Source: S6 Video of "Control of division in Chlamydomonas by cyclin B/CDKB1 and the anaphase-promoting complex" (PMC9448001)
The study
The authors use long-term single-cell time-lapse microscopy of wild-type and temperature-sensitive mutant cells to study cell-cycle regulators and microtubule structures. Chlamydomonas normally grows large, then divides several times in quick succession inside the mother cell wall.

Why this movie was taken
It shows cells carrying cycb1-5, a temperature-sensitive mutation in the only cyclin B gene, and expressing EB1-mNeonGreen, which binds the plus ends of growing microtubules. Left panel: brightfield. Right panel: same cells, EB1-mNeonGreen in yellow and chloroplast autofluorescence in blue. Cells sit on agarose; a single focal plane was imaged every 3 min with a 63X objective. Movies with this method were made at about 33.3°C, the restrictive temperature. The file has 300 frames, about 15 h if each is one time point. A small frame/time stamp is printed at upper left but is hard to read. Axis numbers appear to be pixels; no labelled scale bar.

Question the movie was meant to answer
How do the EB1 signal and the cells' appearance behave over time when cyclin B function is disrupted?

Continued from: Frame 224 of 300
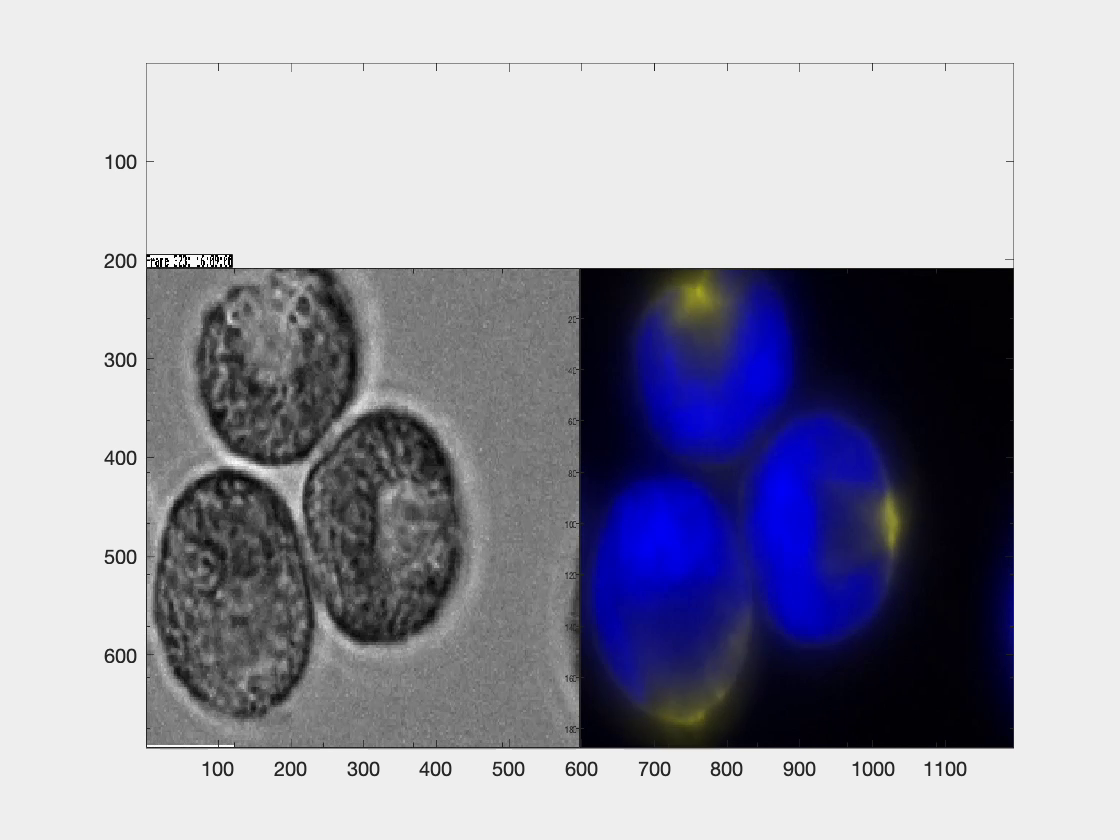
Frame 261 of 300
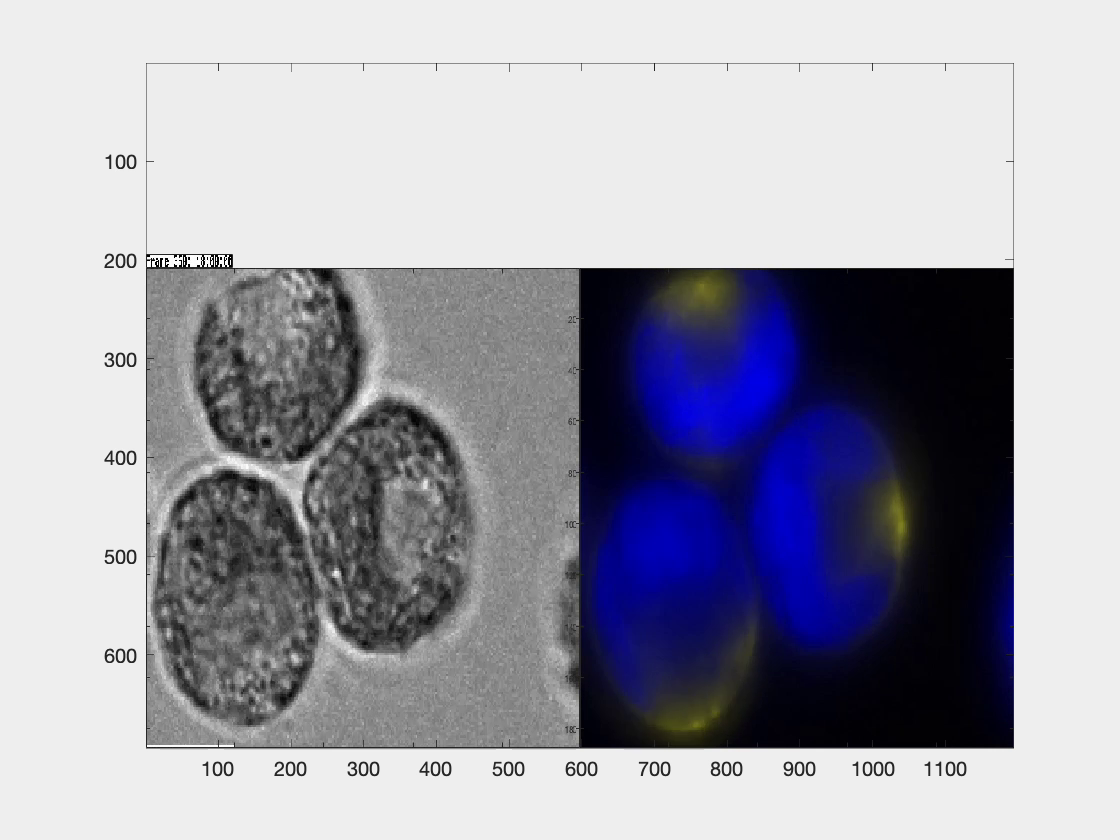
The cells hold their arrest-like state to about 18 h on the stamp, undivided and with EB1 still at the anterior pole. The right-hand cell enlarges a little more, so biosynthesis probably continues after division has stalled.

The right-hand cell's EB1-mNeonGreen cone loosens into a broader cortical crescent with inward haze, and the upper cell's focus becomes softer and dimmer. The lower-left crescent persists, with signal extending along one flank. EB1 first falls by roughly a third in all three cells and then partly recovers. Plus ends keep growing from the basal-body side, but nothing matures into a spindle or furrow array; because the early fall is shared, focus or exposure may explain part of it.

A single oval pale zone, probably the nucleus, stands out in the right-hand cell, with no sign of splitting. Chloroplast autofluorescence drops by about a quarter within some ten minutes in the right-hand cell near 17 h 15 min, and the lower-left cell starts the same fall as the interval ends, while the upper cell stays bright. Such abrupt, separately timed changes argue against lamp drift or bleaching; altered chlorophyll energy use is possible, and neither cell shows lysis. The right-hand pyrenoid ring, still an oval near 16 h 42 min, is lost around the time of that drop. Its apparent EB1 rise coincides with the dimming, so signal overlap between channels could contribute.

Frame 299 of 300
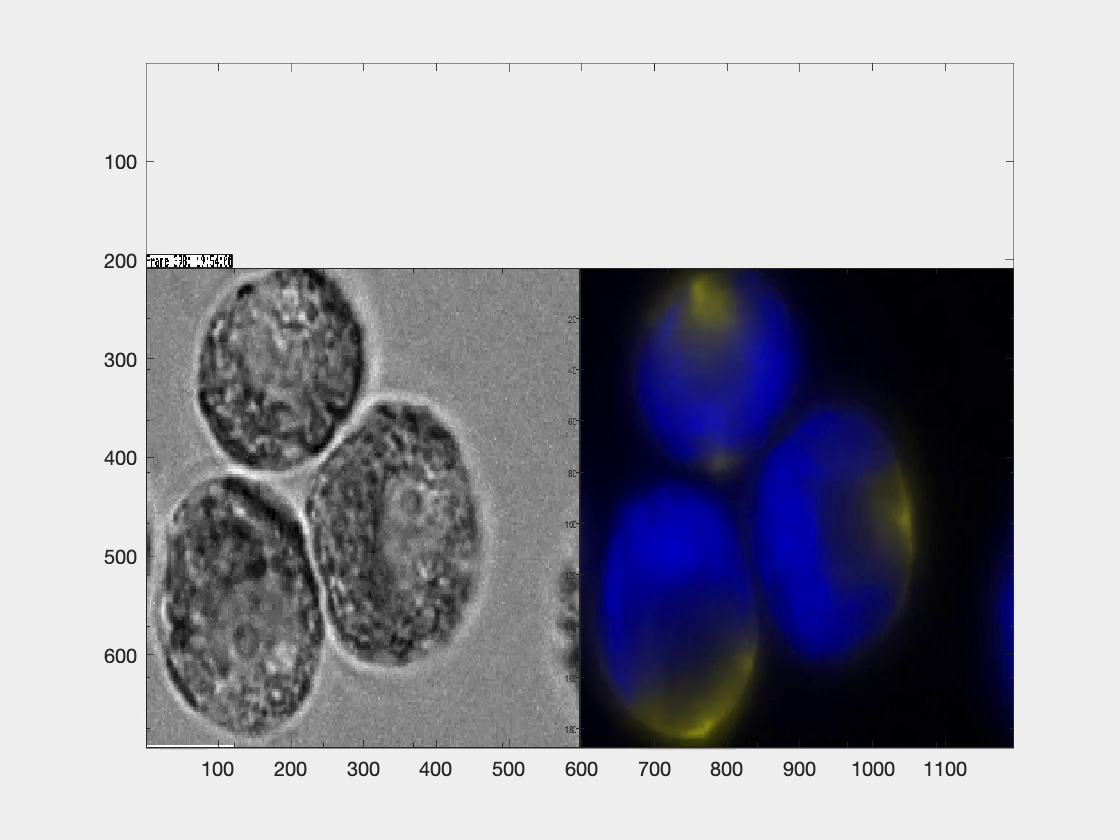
The cells finish the movie, at about 19 h 54 min on the stamp, still undivided, with no visible spindle or furrow after roughly 15 h. EB1-mNeonGreen remains anterior and strengthens again: it tightens and spreads in the right-hand cell, reaches deeper inward in the upper cell and grows along the lower-left crescent and flank. The earlier dip was therefore temporary. In the upper cell, the faint EB1 haze at the opposite end becomes stronger and at moments sharpens to a spot, perhaps plus ends that have grown the length of the cell; a lone weak spot is not evidence of a second spindle pole.

A small ring becomes visible within the pale zone of the lower-left cell at intervals and of the right-hand cell at the end, probably the nucleolus of a single nucleus that has not entered mitosis. The right-hand cell still enlarges slightly. The lower-left chloroplast completes its abrupt dimming and stays dim, while the upper chloroplast now fades more gradually, so the cells may share a delayed physiological decline, though bleaching or focus could contribute.

Overall, microtubule growth and polarity persist while mitosis and cleavage fail, consistent with a cyclin B requirement.

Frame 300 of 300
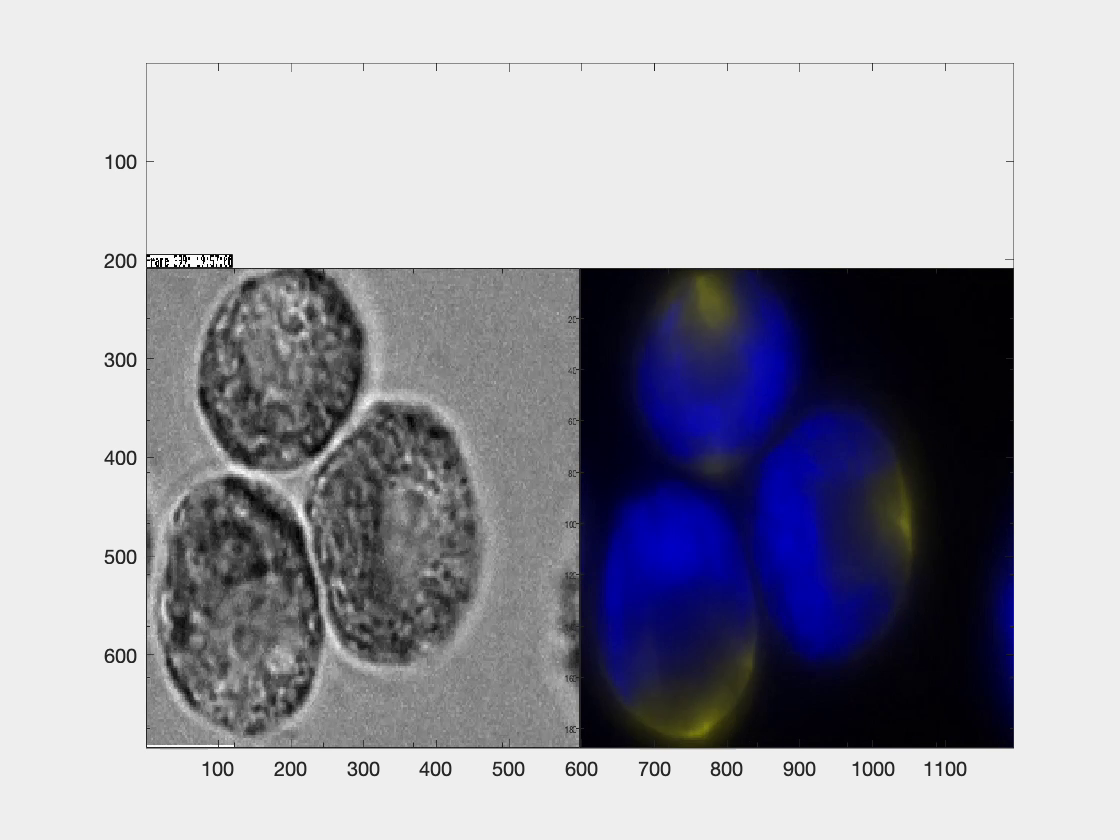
The cells did not visibly change state in this last 3 min step, to about 19 h 57 min on the stamp: all three remain undivided, with EB1-mNeonGreen still at the anterior pole and no spindle or furrow.

The probable nucleolar ring blurs in both the lower-left and right-hand cells at once. Nucleoli do disassemble in many mitoses, but the fine brightfield texture changes across all three cells and no EB1 reorganises around the pale zones, so a small focus shift is the likelier cause. The slight softening of the anterior EB1 signal fits the same shift or ordinary plus-end turnover.

The upper cell's faint EB1 signal at its opposite end is still there, so it is not single-frame noise, though it remains too weak to identify as a pole.

The arrest therefore holds to the end. With no wild-type cells here, attributing it to cyclin B loss depends on comparison with other movies.

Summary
Chlamydomonas grows large, then normally divides several times within its wall. Spindle formation is reported to depend on cyclin B and its CDK partner CDKB1 (PMC8081180), while anterior basal bodies organise the interphase microtubules. Three cycb1-5 cells followed from 5:00 to 19:57 on the stamp grew by about half in outline area by 13:21 and more slowly afterwards, and none divided. EB1-mNeonGreen, reporting growing plus ends, began as faint anterior crescents and started to strengthen by about 9:48. From about 10:30 an inward streak recurred in the right-hand cell, and by 13:21 all three arrays were stronger. By 16:09 they were brighter again, with a compact cone in the right-hand cell and a broad crescent in the lower-left. They then dipped, recovered and ended many-fold brighter than at the start, without a visible spindle or advancing furrow. Mostly between 13:50 and 15:20 the upper cell's EB1 focus, an anterior notch and the chloroplast opening turned together, probably by protoplast rotation; the notch never deepened. Each chloroplast stayed undivided. Autofluorescence fell abruptly in the right-hand cell near 17:15 and the lower-left near 18:00, then gradually in the upper cell.

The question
EB1 stays anterior, strengthens from a faint crescent into a larger, fluctuating array, and forms no visible bipolar spindle or furrow array. The cells enlarge, their central pale zones become clearer, and they remain undivided for about 15 h. Frames 1 and 68 show interphase growth, 168 and 224 the strengthening arrays, and 300 the persisting block. Companion movies made the same way help: a wild-type cell passes from inward streaks to two EB1 poles and a spindle in about half an hour, and cdc27-6, an anaphase-promoting-complex mutant, holds an obvious spindle. A lasting spindle should therefore have been visible here. The movie answers clearly for these three cells' visible behaviour, but only partly for cyclin B's role: it contains no rescued or permissive-temperature cells, no DNA marker, and only one focal plane every 3 min, so a brief or out-of-plane spindle could be missed. Arrest before spindle formation is the best reading.

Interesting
1. The anterior EB1 arrays strengthen over hours and extend inward around the probable nucleus, resembling a wild-type pre-spindle array that never converts. Preparation for division may begin with little cyclin B activity, though larger cells, more reporter or overlap with the dimming chloroplast signal could also brighten it. Confidence is moderate. Three-dimensional imaging with tubulin, basal-body and DNA markers, and reporter levels measured against wild type, would test this.

2. The upper cell's EB1 focus and chloroplast opening rotate together, by at least a quarter turn, without division. Wild-type protoplasts rotate by 90 degrees before cleaving (PMC3273483), so this step may be separable from mitosis. Confidence is low to moderate, because one cell did it and whole-cell rolling is possible. Marking the wall and counting rotations in mutant, wild-type and earlier-arrested cells would help.

3. The right-hand cell's pyrenoid ring is sharp at frame 68, still an oval at frame 235, and lost by frame 248, about when its autofluorescence falls by a quarter. Wild-type pyrenoids dissolve within 5 to 10 min just before the chloroplast divides (PMC13086578), so this could be a division-linked change without mitosis, or late physiological decline. Confidence is low, since focus or rotation could hide the ring. Tagged Rubisco imaged in z-stacks would decide.

